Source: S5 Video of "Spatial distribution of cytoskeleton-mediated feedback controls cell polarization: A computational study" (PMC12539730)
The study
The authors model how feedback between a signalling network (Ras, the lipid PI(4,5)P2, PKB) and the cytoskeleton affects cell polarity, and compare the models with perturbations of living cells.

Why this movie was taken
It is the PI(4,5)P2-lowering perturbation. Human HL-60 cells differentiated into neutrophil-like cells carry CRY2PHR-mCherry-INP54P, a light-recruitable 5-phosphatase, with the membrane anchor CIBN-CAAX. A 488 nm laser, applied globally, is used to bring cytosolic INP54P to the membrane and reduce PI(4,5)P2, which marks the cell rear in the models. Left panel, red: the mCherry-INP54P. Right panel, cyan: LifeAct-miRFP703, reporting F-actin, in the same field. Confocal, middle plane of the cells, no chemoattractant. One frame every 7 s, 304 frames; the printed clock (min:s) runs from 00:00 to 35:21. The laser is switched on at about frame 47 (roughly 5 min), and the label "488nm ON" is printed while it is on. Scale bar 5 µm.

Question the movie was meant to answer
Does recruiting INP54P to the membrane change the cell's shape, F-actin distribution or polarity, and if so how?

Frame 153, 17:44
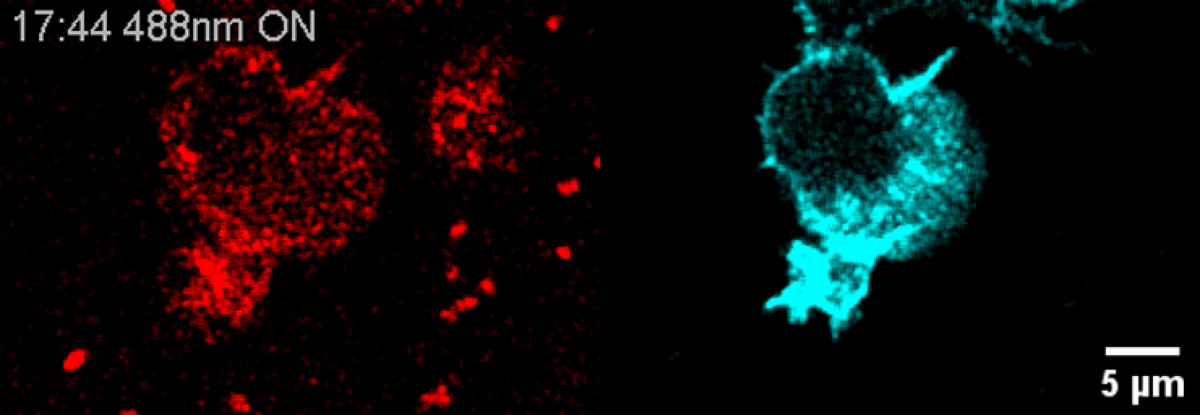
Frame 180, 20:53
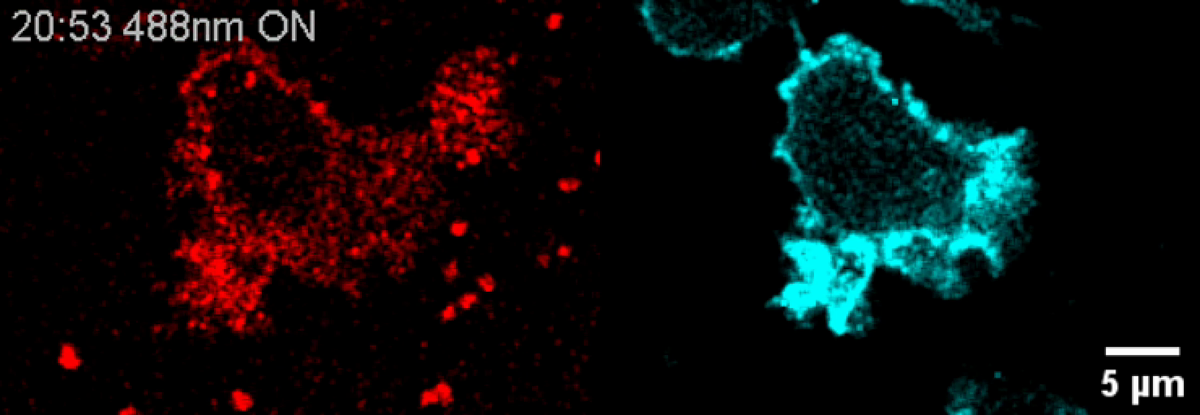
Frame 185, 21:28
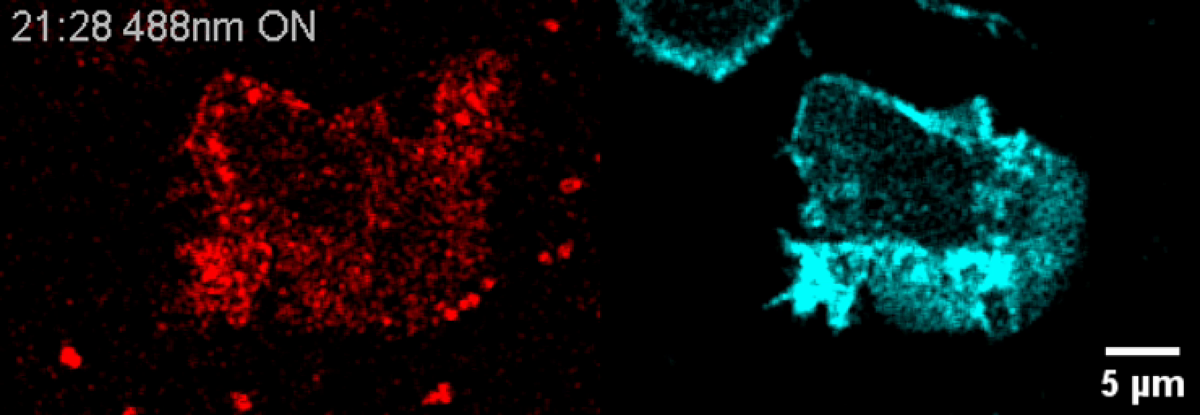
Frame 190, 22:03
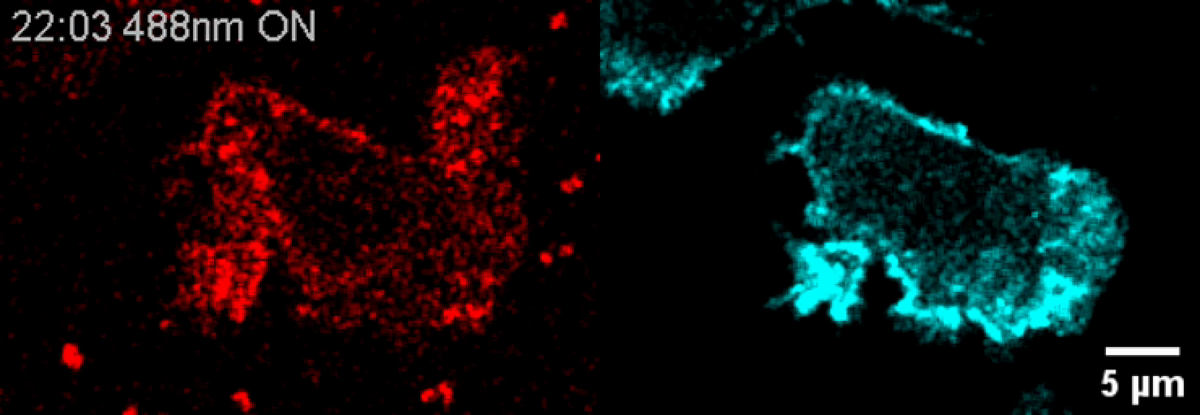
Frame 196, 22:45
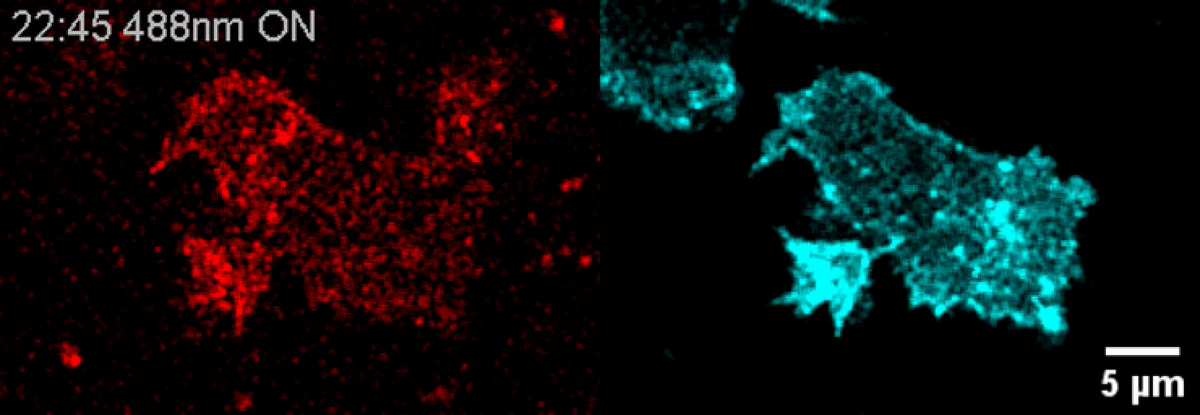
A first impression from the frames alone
One flank fires five F-actin sheets in succession although the phosphatase is recruited globally. Seen: sheets peak near 18:35, 22:15, 26:00, 29:45 and 32:33, each filled with F-actin to its edge and each then notching, stalling or retracting. The first four intervals are nearly equal and the last is shorter. INP54P shows no enrichment that would select this flank. Established: excitable Ras/PI3K-actin networks can oscillate. Inference: lowering PI(4,5)P2 may lower the firing threshold everywhere, while a local memory (residual actin, adhesion) picks the site. The result is relaxation cycles instead of one stable front or uniform spreading.

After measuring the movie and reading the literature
One cell side pulses every few minutes
In the one cell filmed, the same side pushed out and pulled back five times, about every three and a half minutes, but the first push was already under way when the microscope focus jumped to the glass, so when the pulsing began, and whether the lipid-removing enzyme caused it, is not shown.

What the movie cannot test comes first. It holds one analysable cell, no light-only or dead-enzyme control, and no view of the cell's base before or early in the light. Whether the phosphatase causes what follows is open.

In that cell the phosphatase moves toward the rim after light. Later the cell is a stretched body held at its left by a bright, fixed foot and free at its right. The free side pulses five times: its area peaks at 18:33, 22:03, 25:40, 29:31 and 32:26, at intervals of 210, 217, 231 and 175 s, each retraction stopping further out. The left side barely moves. The reader's count, times and side hold. The sheets start at varied points on that side. Stricter thresholds add a weak sixth peak, and the red channel gives unequal intervals, so "repeated" is safe and "clock-like" is not.

The start of the series is misleading. Red specks on the coverslip are invisible early and sharp from frame 152. In that one 7 s step a broad sheet appears formed, the largest jump after frame 120. The focus most likely dropped onto the glass and revealed a lamella already there. Bursts 2 and 3 then rise and fall in mostly steady focus; burst 4 and the trough before burst 5 overlap focus loss. Speck brightness does not follow the pulses (r = 0.19), although the round neighbour's area partly does (r = 0.53), which sheet overlap or focus could explain.

This touches the paper too. It states mid-plane imaging and reads an expanding front from stills at +56 and +1008 s. These lie on either side of the focus change, the second near the top of burst 2. Some apparent expansion may be height and phase; how much cannot be measured.

Why one side? The phosphatase is not enriched there on average. Being tethered left and free right is the simplest selector, but no adhesion marker tests it. Why pulses? The same enzyme turns Dictyostelium into cells that expand and retract in rhythm, generalised in a review. Leading edges elsewhere also cycle without it. The active-Ras movie shows moving, splitting fronts, a weak comparison.

I read this as real edge cycling in one cell: either a known low-PI(4,5)P2 oscillator mode or ordinary front cycling. What is left as new, a one-sided version in a human neutrophil-like cell, is untested.

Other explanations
(a) Ordinary protrusion-retraction cycling, independent of INP54P: about 0.4. For: leading edges cycle without PI(4,5)P2 depletion in other cells, and this movie cannot show absence before light. Against: S4 shows no five-pulse side, though it is a weak comparison.
(b) Focus artefact for the whole rhythm: about 0.15. For: jump at 152, defocus at burst 4 and before burst 5, neighbour area r = 0.53. Against: debris versus flank area r = 0.19 without a matching rhythm; bursts 2-3 occur in mostly steady focus. As explanation of the apparent ONSET at frame 152: about 0.9.
(c) Geometry or adhesion selects the side: the star-shaped foot at lower left stays fixed, leaving the right free. About 0.6 as site selector; compatible with either cause; no adhesion marker. Contact with the round neighbour is also possible.
(d) Local INP54P enrichment: about 0.05; mean ratio below 1, although the ratio rises with edge speed (r = 0.56).
(e) Strict clock: weak; four intervals, extra peaks at some thresholds, unequal red-channel intervals.

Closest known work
Nearest: PMC6413885 (Miao 2019, opened): INP54P recruitment in giant Dictyostelium cells expands waves and after about 10 min gives an 'oscillator'; single-cell oscillators are described too. Same: phosphatase recruitment, repeated expansion. Differs: amoeba, whole-cell, rapamycin. 
PMC8666840 (opened): low-PI(4,5)P2 Dictyostelium oscillatory mode with strongly periodic basal area. Differs: species, whole-cell cycle.
PMC12380181 (review, opened): threshold loss gives synchronised oscillatory expansion and contraction, citing Miao 2017 (not opened; not returned by).
PMC7380942 (opened): Rac/Rho cycles drive protrusion-retraction at a leading edge, in another cell type, without PI(4,5)P2 depletion.
PMC12874148 (abstract only): Rac-inhibitor feedback model for HL-60 cells.
Left as new: only that one human neutrophil-like cell with recruited INP54P pulses on one side. Searches returned no such report; they cover open PMC titles and abstracts only.

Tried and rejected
Whole-rhythm focus artefact: tested with debris, rejected for bursts 2-3, accepted for the onset. The first debris proxy included the time stamp and was redone. Local phosphatase enrichment: not found on average. Left-right seesaw: only a small opposite change (r = -0.45), not pursued. LifeAct rising with edge speed: not found. S4 component areas: cells merge in the mask, no period readable. Pre-light pulses: one area peak (frame 19) in another plane, no test. Independent red-channel timing: supports bursts but not equal intervals.

